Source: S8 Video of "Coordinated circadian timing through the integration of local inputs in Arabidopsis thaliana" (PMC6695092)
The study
The authors image the promoter activity of a circadian clock gene across Arabidopsis thaliana seedlings for several days, and test how timing in different parts of the plant responds to light, sugars, cuts and mutations.

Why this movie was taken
It is the osmotic control for a local sugar treatment; mannitol is a poorly metabolised sugar, and the companion movie uses sucrose. A wild-type (Col-0) seedling carrying GI::LUC (GIGANTEA promoter driving luciferase) was grown for 4 days in 12 h light-12 h dark cycles. The root was cut off at the hypocotyl junction and laid across two adjacent agar pads: about the top 1 mm on medium with 90 mM mannitol, the rest on medium without sugar. It was then imaged in constant darkness. Single panel; colour shows luminescence counts (bar 400 to 800, dark purple low, yellow high). One frame every 90 min (20 min exposure), from 24 to 144 h after transfer to darkness. Scale bar 0.5 mm. The pad boundary and root ends are not labelled.

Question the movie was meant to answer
How does the reporter signal vary over time and along the length of the root when only its top portion touches mannitol?

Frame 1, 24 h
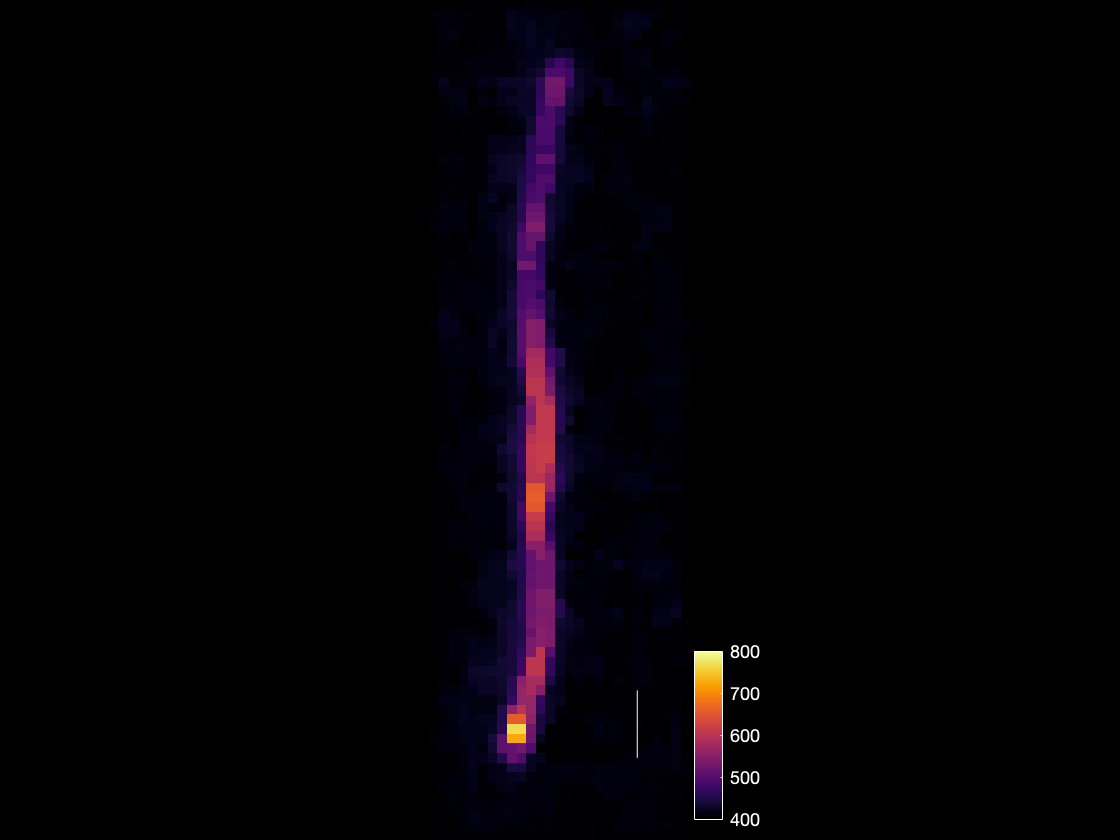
The system is an excised Arabidopsis root whose cells each run a circadian clock, a loop of transcriptional repressors that keeps cycling without light. GIGANTEA normally peaks late in the subjective day, when its morning and night repressors are low. Here its promoter drives luciferase, so luminescence follows promoter activity, scaled by cell number, luciferin and ATP. Cutting removed the shoot, and with it the supply of sugar and other signals, so any rhythm must come from the root's own cells, which may influence their neighbours. Mannitol at the shootward end imposes osmotic stress but little usable carbon. If sucrose resets these clocks as a metabolic signal, mannitol should not reproduce its effect.

At 24 h the root is still expressing the reporter along its roughly 5 mm length, but unevenly. The strongest activity lies just behind one end, probably the tip, where small, dense meristem cells pack many reporters into little volume. A second, broader maximum occupies the middle root, with weaker expression between the two. The opposite, presumably cut end, which would include the mannitol-exposed millimetre, is dim. These differences could reflect clock phase, expression level or cell density; one time point cannot separate them, nor show that mannitol causes the dimness.

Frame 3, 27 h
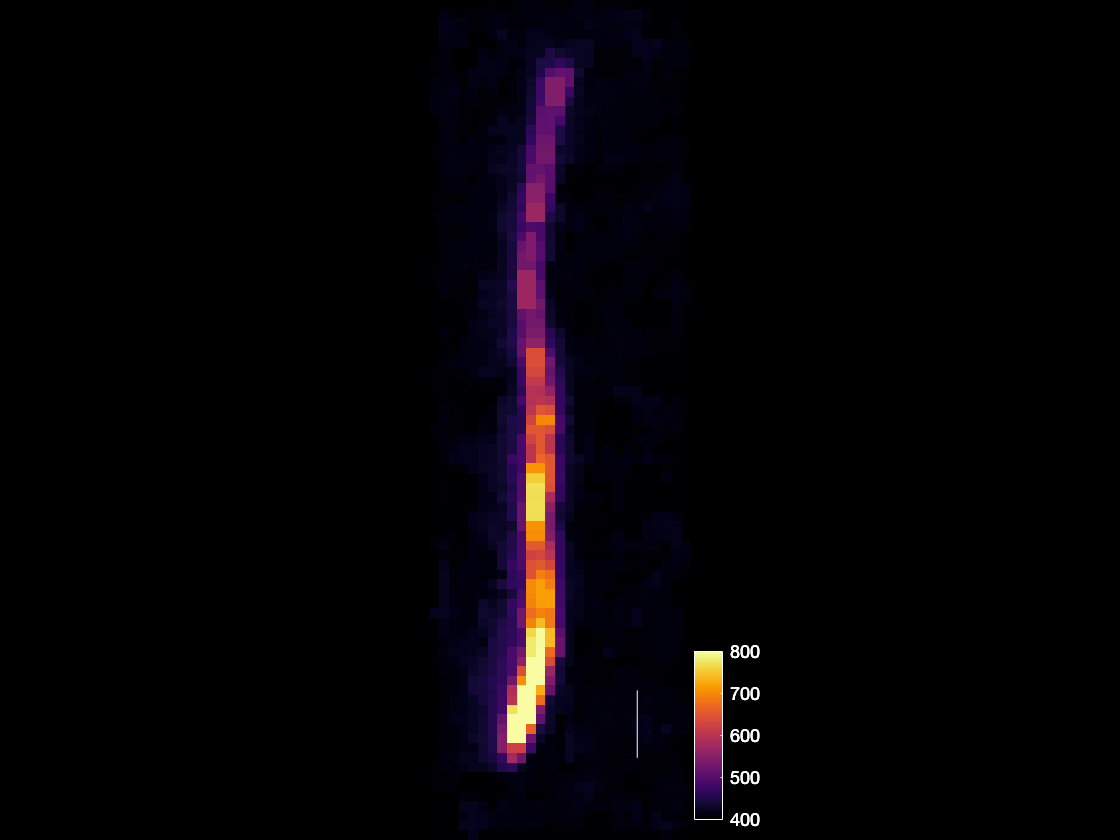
Root cells are now raising GIGANTEA promoter activity, fastest near the presumed tip, as expected if their clocks are climbing toward the daytime GI peak. The increase begins in roughly the last millimetre, where cells shootward of the initial bright spot turn up first. By 27 h about 0.8 mm there is at or beyond the top of the scale, so its true level is hidden. The weaker stretch beyond fills in next, and the middle root climbs mainly in the second half of the interval.

Such a rapid rise argues against cell density alone: the bright zone now extends past the likely meristem into probably elongating and maturing cells. The shootward spread could reflect clocks nearer the tip running slightly ahead, cell-to-cell coupling, or higher amplitude crossing the same level sooner; only peak times will separate these.

The presumed cut end rises slightly, so its cells still express the reporter, but mannitol's effect remains unresolved.

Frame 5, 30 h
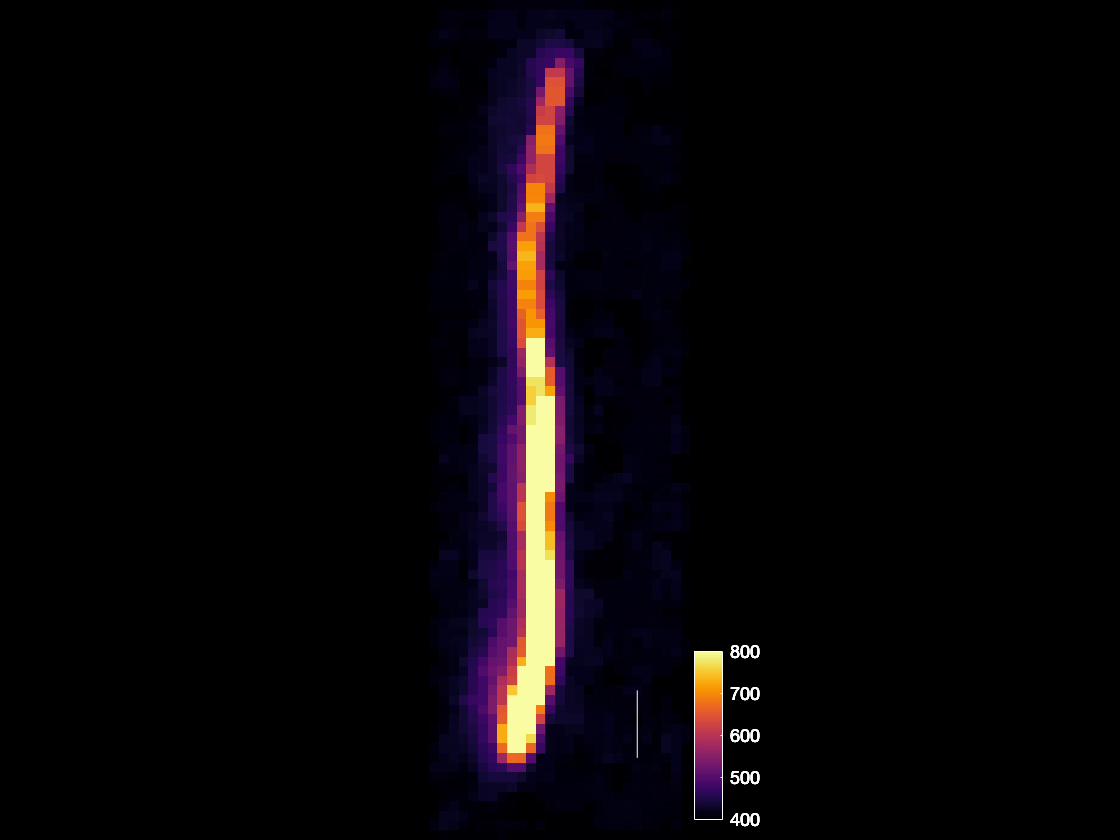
Cells along the whole root, including the presumed cut end, are now driving GIGANTEA. This fits clocks in the same rising part of the cycle, with repression by the morning proteins CCA1 and LHY, which bind the GI promoter, probably easing. The rise came in both halves of the interval, and no region has turned down.

Spread is not a simple front from the tip: middle-root cells reached the top of the scale as a separate patch before the weaker stretch between them and the tip zone filled in. About 3 mm is now saturated. Locally running clocks with different amplitudes or slight phase offsets explain this at least as well as a signal passed cell to cell.

The shootward millimetre, presumably on mannitol, climbed from roughly 500-550 to 600-700 counts, so osmotic stress there does not block GI induction. It gained less than the adjoining millimetre, but only peak times will show whether its cells lag or simply express less.

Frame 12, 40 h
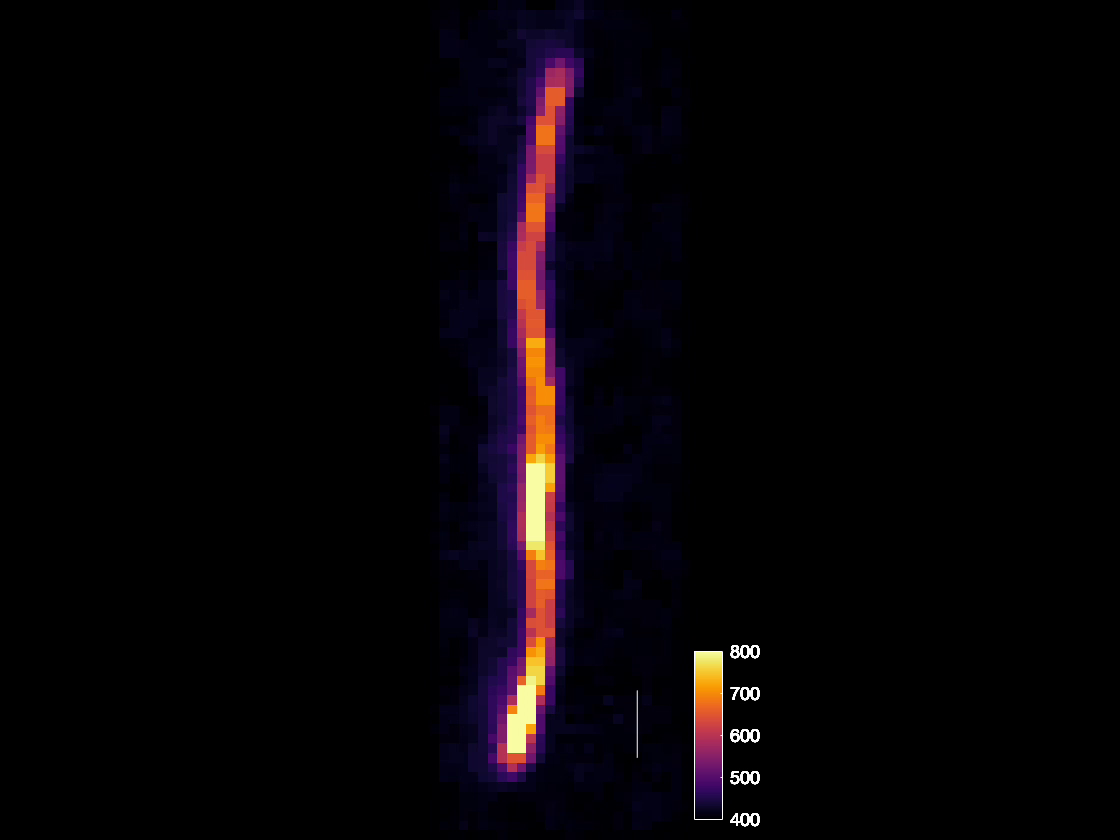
The root's clocks pass their GIGANTEA peak and enter the falling phase nearly together, so excised cells complete the turn without shoot or light. Expression climbs until about 33 h, holds near its maximum to about 36 h, then falls along the whole root, most steeply after 36 h. If darkness began at dawn, this peak is late subjective day; the fall probably reflects evening repressors (the ELF3-ELF4-LUX complex, TOC1) shutting the promoter, with short-lived luciferase activity following.

The cells that saturated last, in the shootward 2 mm, drop out first after 36 h, joined by 38 h by the stretch behind the tip zone, while the tip zone and a middle-root patch stay at the ceiling at 40 h. Late arrival plus early exit is what a lower amplitude gives, so brightness differences explain most of the pattern.

True peaks are hidden by saturation, but light scattered beside the root is strongest at about 32-33 h next to the stretch and tip and at about 34-35 h next to the presumed mannitol end. The distal root therefore leads by only 1-2 h, and this lag is shared with untreated cells further along, so there is no clear sign of a mannitol-induced delay.

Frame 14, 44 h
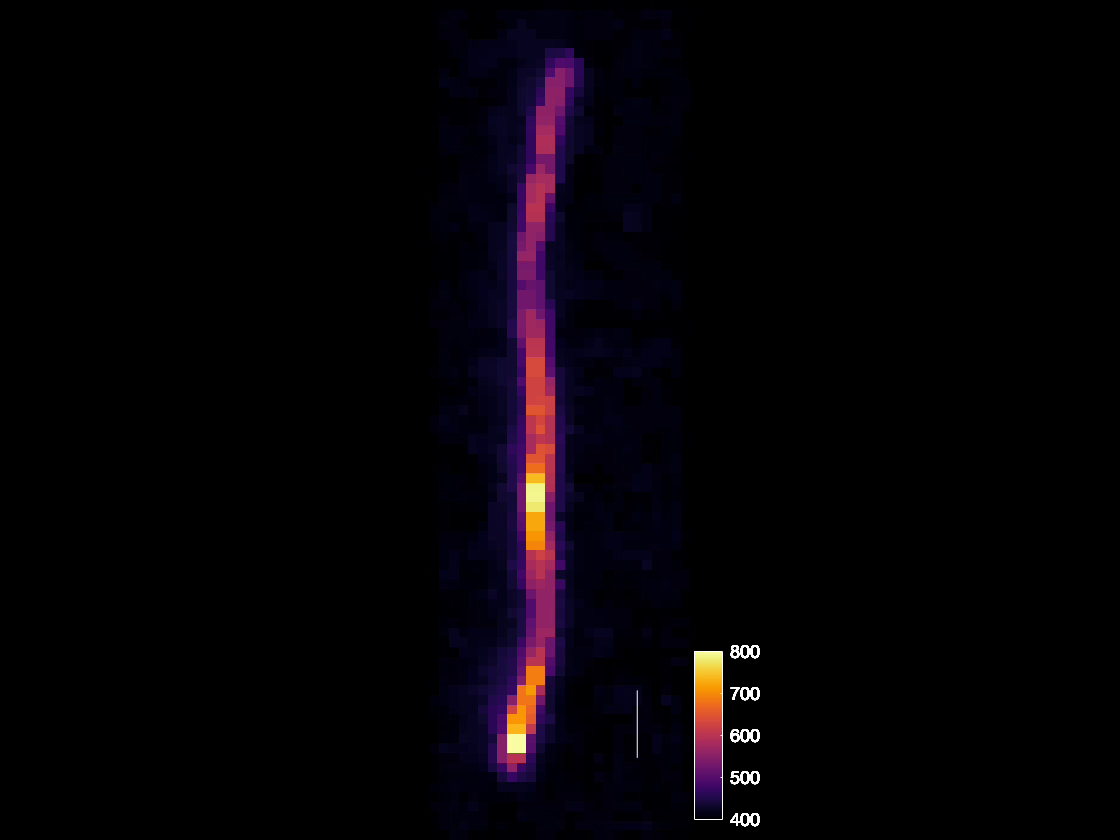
Root cells are continuing the shared fall from the GIGANTEA peak, in every region and without visible spreading from one to the next. Where counts are measurable, the drop is mostly steeper before 42 h: the stretch behind the tip zone goes from about 640 to 590, then 560. Such slowing suggests promoter repression is already well established, with remaining luciferase activity decaying toward a trough.

The tip zone and middle patch leave the ceiling at similar rates, so high amplitude rather than delayed phase still explains their persistence. Only cells just behind the tip stay saturated, where activity was also highest at 24 h; dense meristem probably contributes a high baseline.

The presumed mannitol millimetre falls from roughly 640 to 570, so osmotic stress does not stop the decline. Cells about 1.3-1.9 mm from the cut end drop further, to 520-540. This could be a slight phase difference, weaker expression or a mannitol effect; the next rise should help separate them.

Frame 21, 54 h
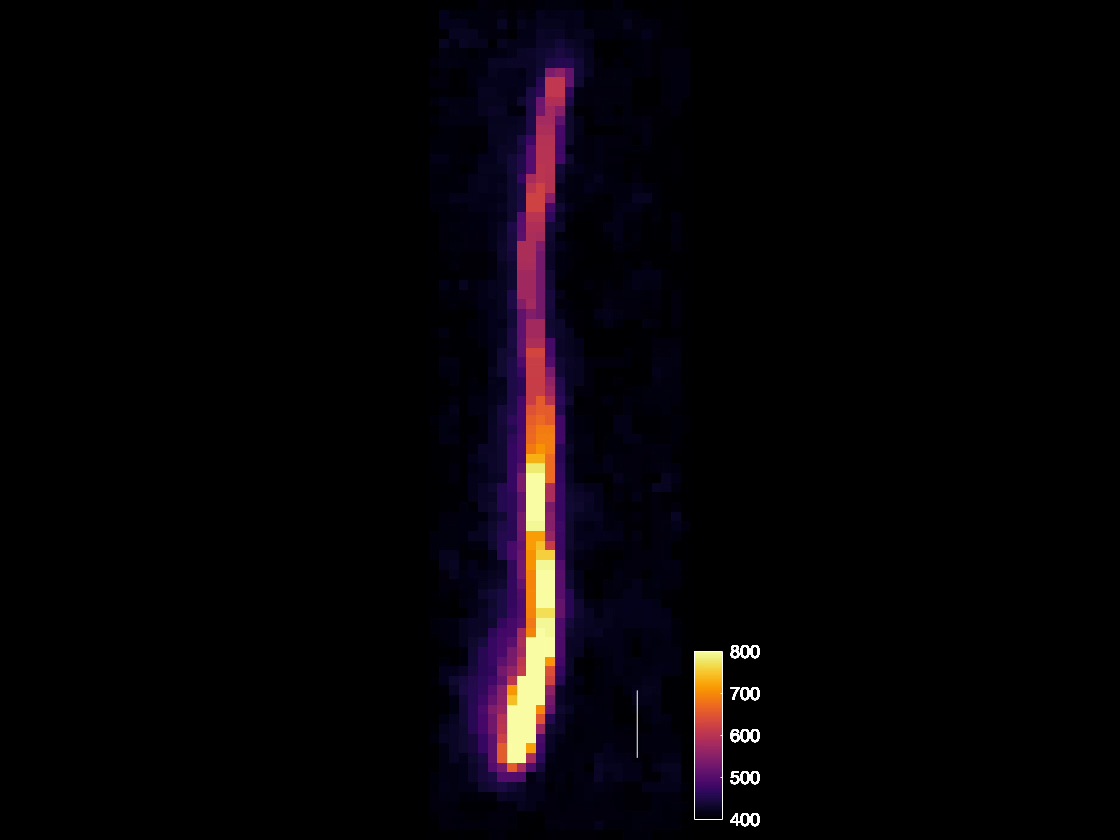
Root cells pass their GIGANTEA trough and start a second rise, showing that the excised root's clocks restart a cycle without shoot or light. Activity falls in every region to about 48 h. The tip zone then climbs steeply and reaches the ceiling by 51-52 h. Release of the promoter as CCA1 and LHY decline probably drives this, as in the first rise.

The stretch behind the tip turns up with little delay, from about 510 counts at 48 h to 580 at 51 h and saturation by 54 h. The middle patch, though brighter at the trough, barely changes until after 51 h. Amplitude alone does not explain that order, so cells nearer the tip probably do run ahead in this cycle, more clearly than in the first. Coupling or graded local phases could produce this.

The presumed mannitol millimetre stays near 500-530 until 51 h, then reaches about 600. The adjoining cells rise alongside it, so there is no obvious mannitol-specific phase shift.

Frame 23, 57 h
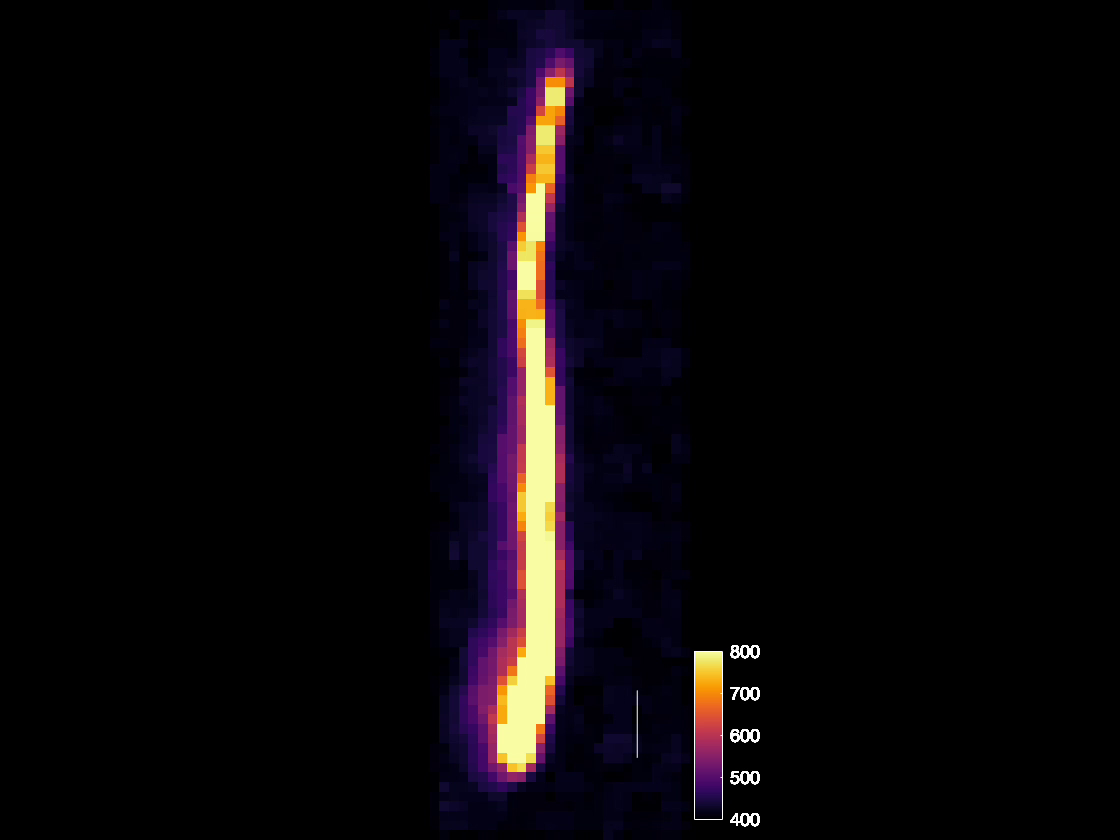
Root cells are now driving the second GIGANTEA rise toward its crest. Within about 3 h the tip zone, the stretch behind it and the middle root become one continuous saturated domain, presumably because GI is released from repression throughout. No region has turned down.

The saturated domain extends shootward by roughly 1 mm, in the order expected if tip-side clocks lead. It is not a simple relay, though: cells about 0.9-1.6 mm from the presumed cut end climb from roughly 580 counts to the ceiling, while a short segment between them and the domain remains near 720. Local clocks with unequal phases or amplitudes explain this best, and neighbour coupling may still bias the order.

The presumed mannitol millimetre also accelerates, mostly after 56 h, from about 600 to 700-780. Osmotic stress therefore permits strong second-cycle induction. Its gain is again smaller than that of the adjoining cells, but lower amplitude, later phase and mannitol itself cannot yet be separated.

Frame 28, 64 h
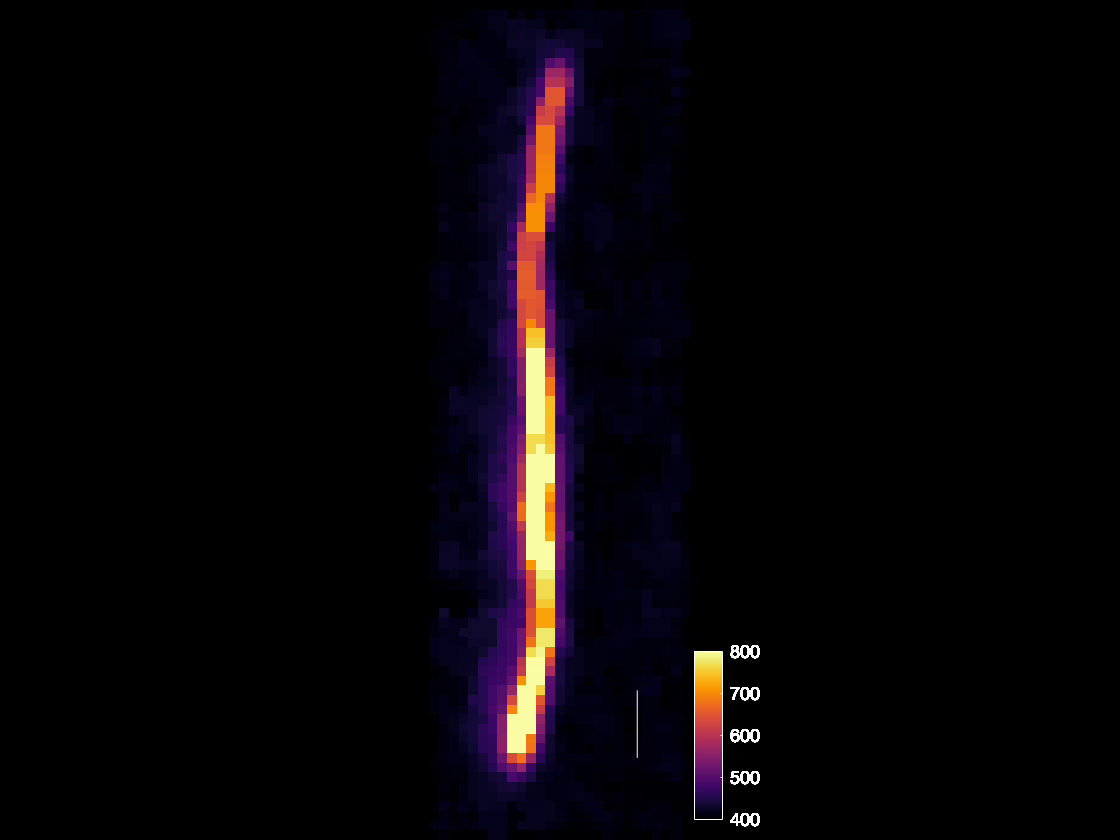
Root cells crest in their second GIGANTEA cycle and turn into the second fall, about 24-26 h after the first crest, so the excised root sustains a near-daily rhythm without shoot or light. The peaks are slightly staggered. Although the tip zone's core is saturated, its flanking signal is strongest at 57-58 h and then shrinks, whereas the presumed mannitol millimetre is still rising at 58 h and crests around 60 h. This strengthens the case for a modest tip lead, now about 2-2.5 h.

The decline steepens after 62 h, probably as evening repressors close the promoter again. The mannitol end drops to about 650-700 counts and the adjoining cells to about 640-670, with the stretch behind the tip also fading. The mannitol end crests and turns with its neighbours, all at about 60 h, giving no mannitol-specific shift. Its smaller gain at 57 h therefore partly reflected a later peak. It again reaches the top of the scale, as it did at its first crest, so osmotic stress has not visibly damped expression so far.

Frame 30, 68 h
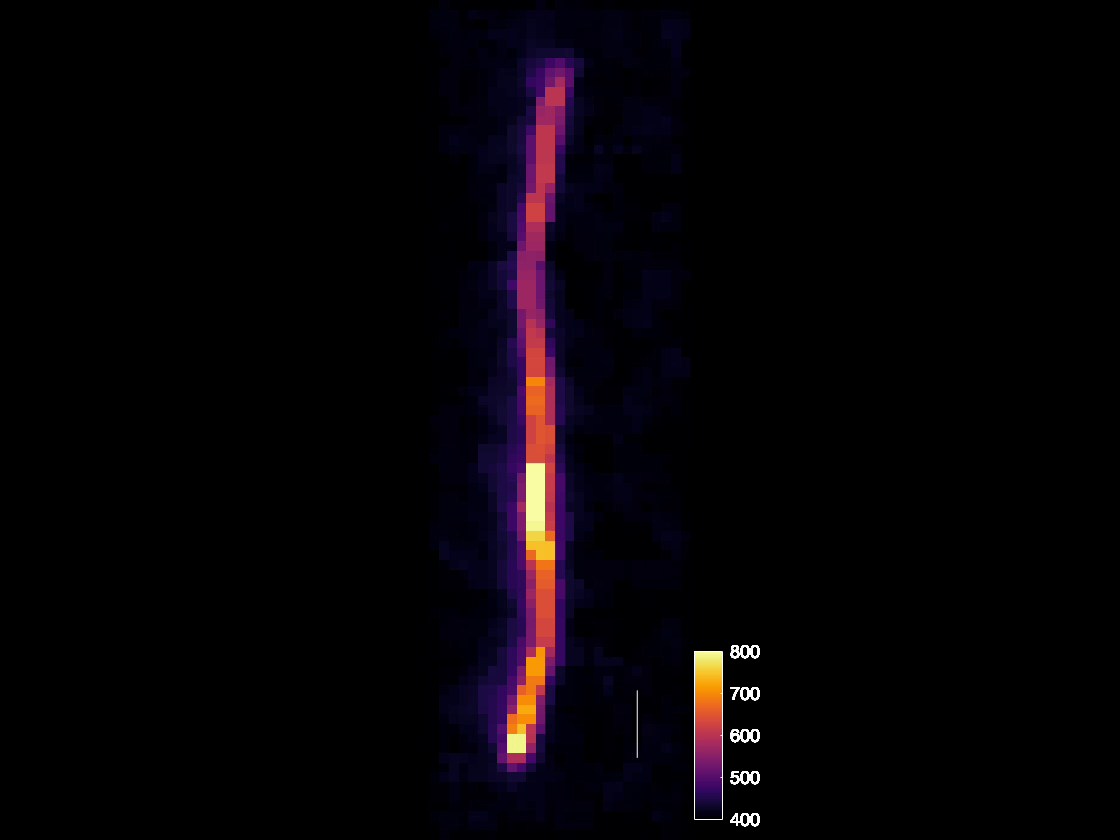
Root cells are well into the second fall of GIGANTEA activity. Every region declines without a boundary sweeping along the root, as expected if local clocks are closing the promoter again, probably through evening repressors. The stretch behind the tip loses most of its signal by 66 h, then slows near 640 counts, while most of the tip zone leaves the ceiling only after 66 h and reaches about 700-730. Shootward middle-root cells drop furthest, from saturation to about 620-660.

About 0.5 mm of middle root now stays saturated, whereas at 44 h, one cycle earlier, only cells just behind the tip did. Because this patch also rose late, a later phase may contribute to its persistence, weakening my 44 h preference for amplitude alone. Higher second-cycle expression there remains possible.

The presumed mannitol millimetre falls to about 590-620, and its neighbours to 555-580. Osmotic stress again neither blocks the decline nor visibly separates this end's timing from adjoining cells.

